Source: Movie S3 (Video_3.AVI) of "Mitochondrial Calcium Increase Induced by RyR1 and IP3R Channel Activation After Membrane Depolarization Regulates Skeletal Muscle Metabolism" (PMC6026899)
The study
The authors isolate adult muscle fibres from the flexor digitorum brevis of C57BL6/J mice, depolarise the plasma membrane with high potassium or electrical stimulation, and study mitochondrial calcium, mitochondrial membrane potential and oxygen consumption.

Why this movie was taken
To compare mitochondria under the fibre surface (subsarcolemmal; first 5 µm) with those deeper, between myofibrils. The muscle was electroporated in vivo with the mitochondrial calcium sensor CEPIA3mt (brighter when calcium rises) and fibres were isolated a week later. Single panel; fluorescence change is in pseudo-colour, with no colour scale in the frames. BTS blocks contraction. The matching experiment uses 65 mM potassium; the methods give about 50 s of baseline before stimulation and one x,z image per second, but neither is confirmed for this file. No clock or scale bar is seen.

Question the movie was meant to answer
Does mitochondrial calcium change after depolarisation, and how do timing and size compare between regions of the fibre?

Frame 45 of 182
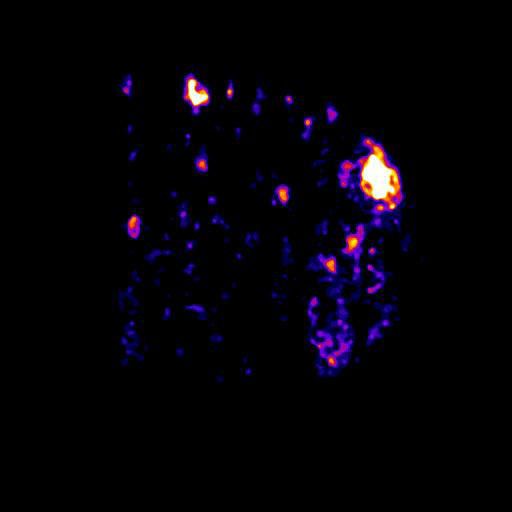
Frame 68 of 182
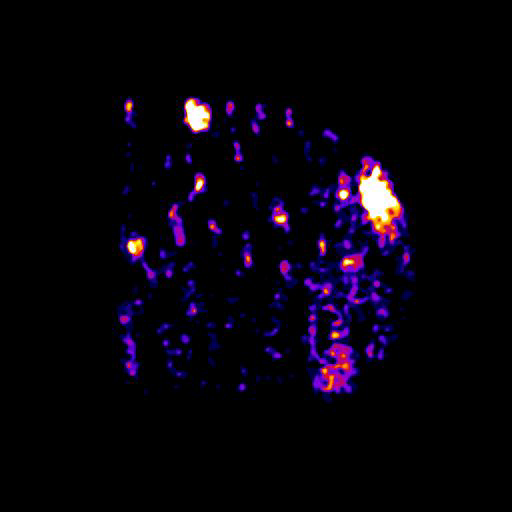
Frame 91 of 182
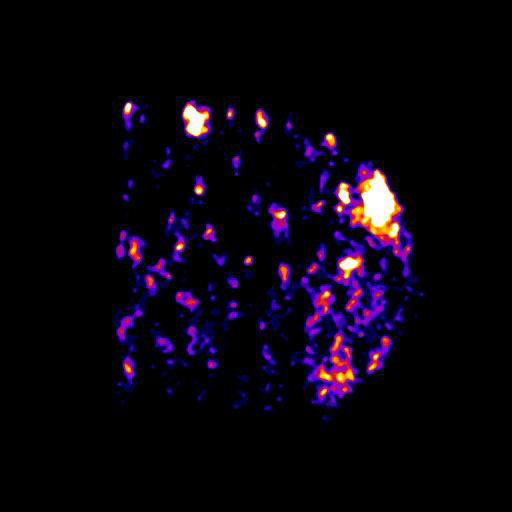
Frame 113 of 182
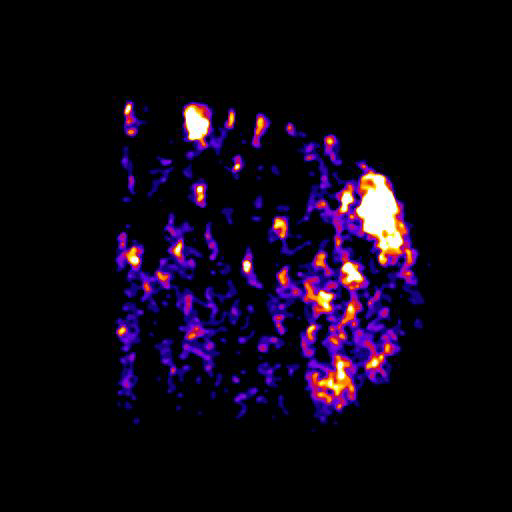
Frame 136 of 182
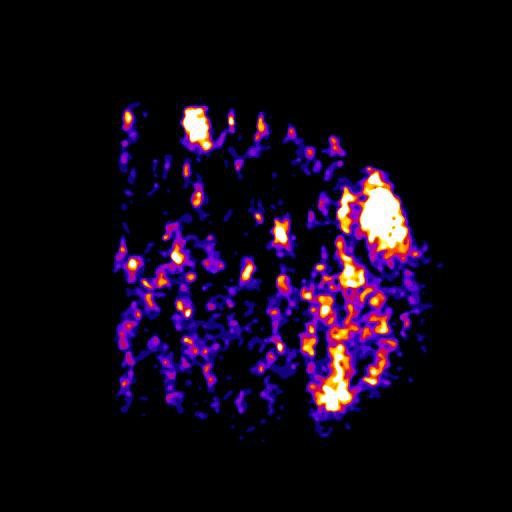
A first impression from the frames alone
Matrix calcium signal builds for about 85 frames, much longer than brief release would drive. Seen: CEPIA3mt turns upward in both pools around frames 44-50, keeps gaining past frames 91 and 113, and flattens only near frame 130. Established: Cav1.1 inactivates during sustained depolarisation, so calcium release through RyR1 should wane. Inference: a gain this long suggests continued low-level release or calcium entry, very slow NCLX efflux, slow potassium equilibration in the T-tubules, or matrix alkalinisation brightening the sensor. If one frame is one second, the rise takes about 80 s.

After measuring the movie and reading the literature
Slow mitochondrial calcium rise, already plotted by authors
In one depolarised mouse muscle fibre, a mitochondrial calcium sensor brightens for about 80 to 90 frames before levelling off; the rise is there, but the authors already plot it, and this movie alone cannot show its cause.

In this single fibre the mitochondria brighten slowly, as the first reader said. What cannot be learned here is why: the movies contain no pH sensor, no calcium-insensitive matrix protein, no exchanger block and no calcium-free solution.

Displayed brightness falls for 44 frames, reaches its minimum at 44-49, and about triples by frame 130. The fibre also jumps 28 pixels at frames 43-45 and then sinks to the end. I registered the frames and followed 40 puncta. All 40 are brighter at frames 88-94 than in the settled baseline, 37 climb over frames 46-111, and none climbs before the jump or after frame 136. Regional plateaus begin at frames 123-137.

Several measurements limit this. During the rise, displacement and brightness are almost perfectly correlated. Comparing equal displacement, 40 of 40 puncta are brighter late than in the settled baseline, but comparison with the first few frames shows no gain or a reversal, because the signal was then still falling. Deeper puncta reach half-rise later, and only 29 of 40 exceed the opening frames by frame 91. The fold change is therefore not trustworthy, although the slow rise is.

It repeats in all three other CEPIA3mt movies: 33/35 tiles in S1, 79/82 in S7, and more weakly 46/74 in S2. S7 is nearly motionless and peaks near frame 134. Its rise starts near frame 33, before the stated potassium time, which I cannot explain.

The source paper already reports a slow, sustained increase and plots it for both pools in Fig 5H-I, lasting about 85-100 s. Landmarks in Fig 5I resemble this movie, but regional behaviour does not match my traces, so identity is only possible. The text's 30 s to maximum disagrees with its own traces.

On cause, the paper's data favour internal release: a cytosolic spike of seconds with a later matrix peak, and a matrix rise abolished by blocking RyR1 and IP3R together. These argue indirectly against alkalinisation as the main cause and against slow potassium entry into T-tubules. Efflux rate and calcium entry remain open. The authors also suspect slow sensor behaviour.

Other fibres studied by voltage clamp show matrix calcium synchronised with cytosol; stimulated fast fibres show continued accumulation at steady cytosolic calcium. The observation is real, and already in the source paper.

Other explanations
1. Drift or refocusing makes most of the S3 rise: 13%. For: 28 px jump then return; displacement-brightness rho -0.99; half-rise time varies with depth; index reverses at shift +6. Against: 40/40 puncta brighter at matched shift -1/-2; after 136 the fibre sinks further but 0/40 rise; S7 rises with almost no drift. Movement along the unseen fibre axis cannot be measured.
2. Recovery from bleaching or a settling transient as sole cause: 7%. For: S3 and S7 both fall first; S7 starts rising before stated stimulation; 11/40 puncta are not above frames 1-3 by frame 91. Against: 36/40 exceed frames 1-3 at plateau; release blockers abolish the rise in the paper.
3. Matrix alkalinisation or other non-calcium sensor effect as main cause: 5%, not tested. Against, indirectly: double block abolishes the rise. The FCCP fall does not discriminate, since FCCP also acidifies the matrix (established knowledge).
4. Slow potassium equilibration in T-tubules as rate-limiter: under 5%. Against: sharp RCaMP spike on potassium and slow matrix rise after electrical stimulation, Fig 2C-D.
5. Display-gain change at 112-113: cannot explain a ramp that begins at 46; puncta step ratios span 0.94-1.80, though saturation and cutoff weaken that test.
Slow NCLX efflux or calcium entry: possible contributors, untested.

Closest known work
Nearest: PMC6026899 (opened), the source: same sensor, stimulus, region comparison and slow rise. Nothing in the main observation is left as new; only the steepening at 107-120 is not discussed in the passages I read, and Fig 5I draws a similar kink.
PMC3789688 (opened, passages): mouse fast fibres, ratiometric matrix sensor. Same: matrix accumulation continues while cytosolic calcium is steady; slowest decay 0.03 per s; exchanger block prolongs transients. Differs: electrical trains, rise in 20-30 ms.
PMC5387329 (opened, passages; Karam 2017, cited by the source): FDB, mt11-YC3.6, voltage steps up to 800 ms. Differs: matrix peak has a small delay but is synchronised with cytosol.
PMC9297197 (opened, passages): review; fast matrix rise, slow decrease, summation.
PMC13115088 (search listing only): soleus mitochondrial calcium plateau during repeated tetani.
CEPIA sensor paper (PMC4082642, id from memory): not available.

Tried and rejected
Duplicate or spliced frames: none. Standard Fire colour table fits poorly (mean residual 16.6); summed RGB repeats the counts. Fixed unregistered surface windows give a false instant step at frame 44 and return to zero, so were replaced by registered windows. My earlier 40/40 against the early minimum was biased; replaced by the settled-baseline count. Position-only account: not supported at -1/-2, undecided at +2, reversed at +6. Global gain change: not favoured, not excluded. Literature searches found no other muscle matrix signal rising for over a minute in the abstracts listed; this is a limited search.

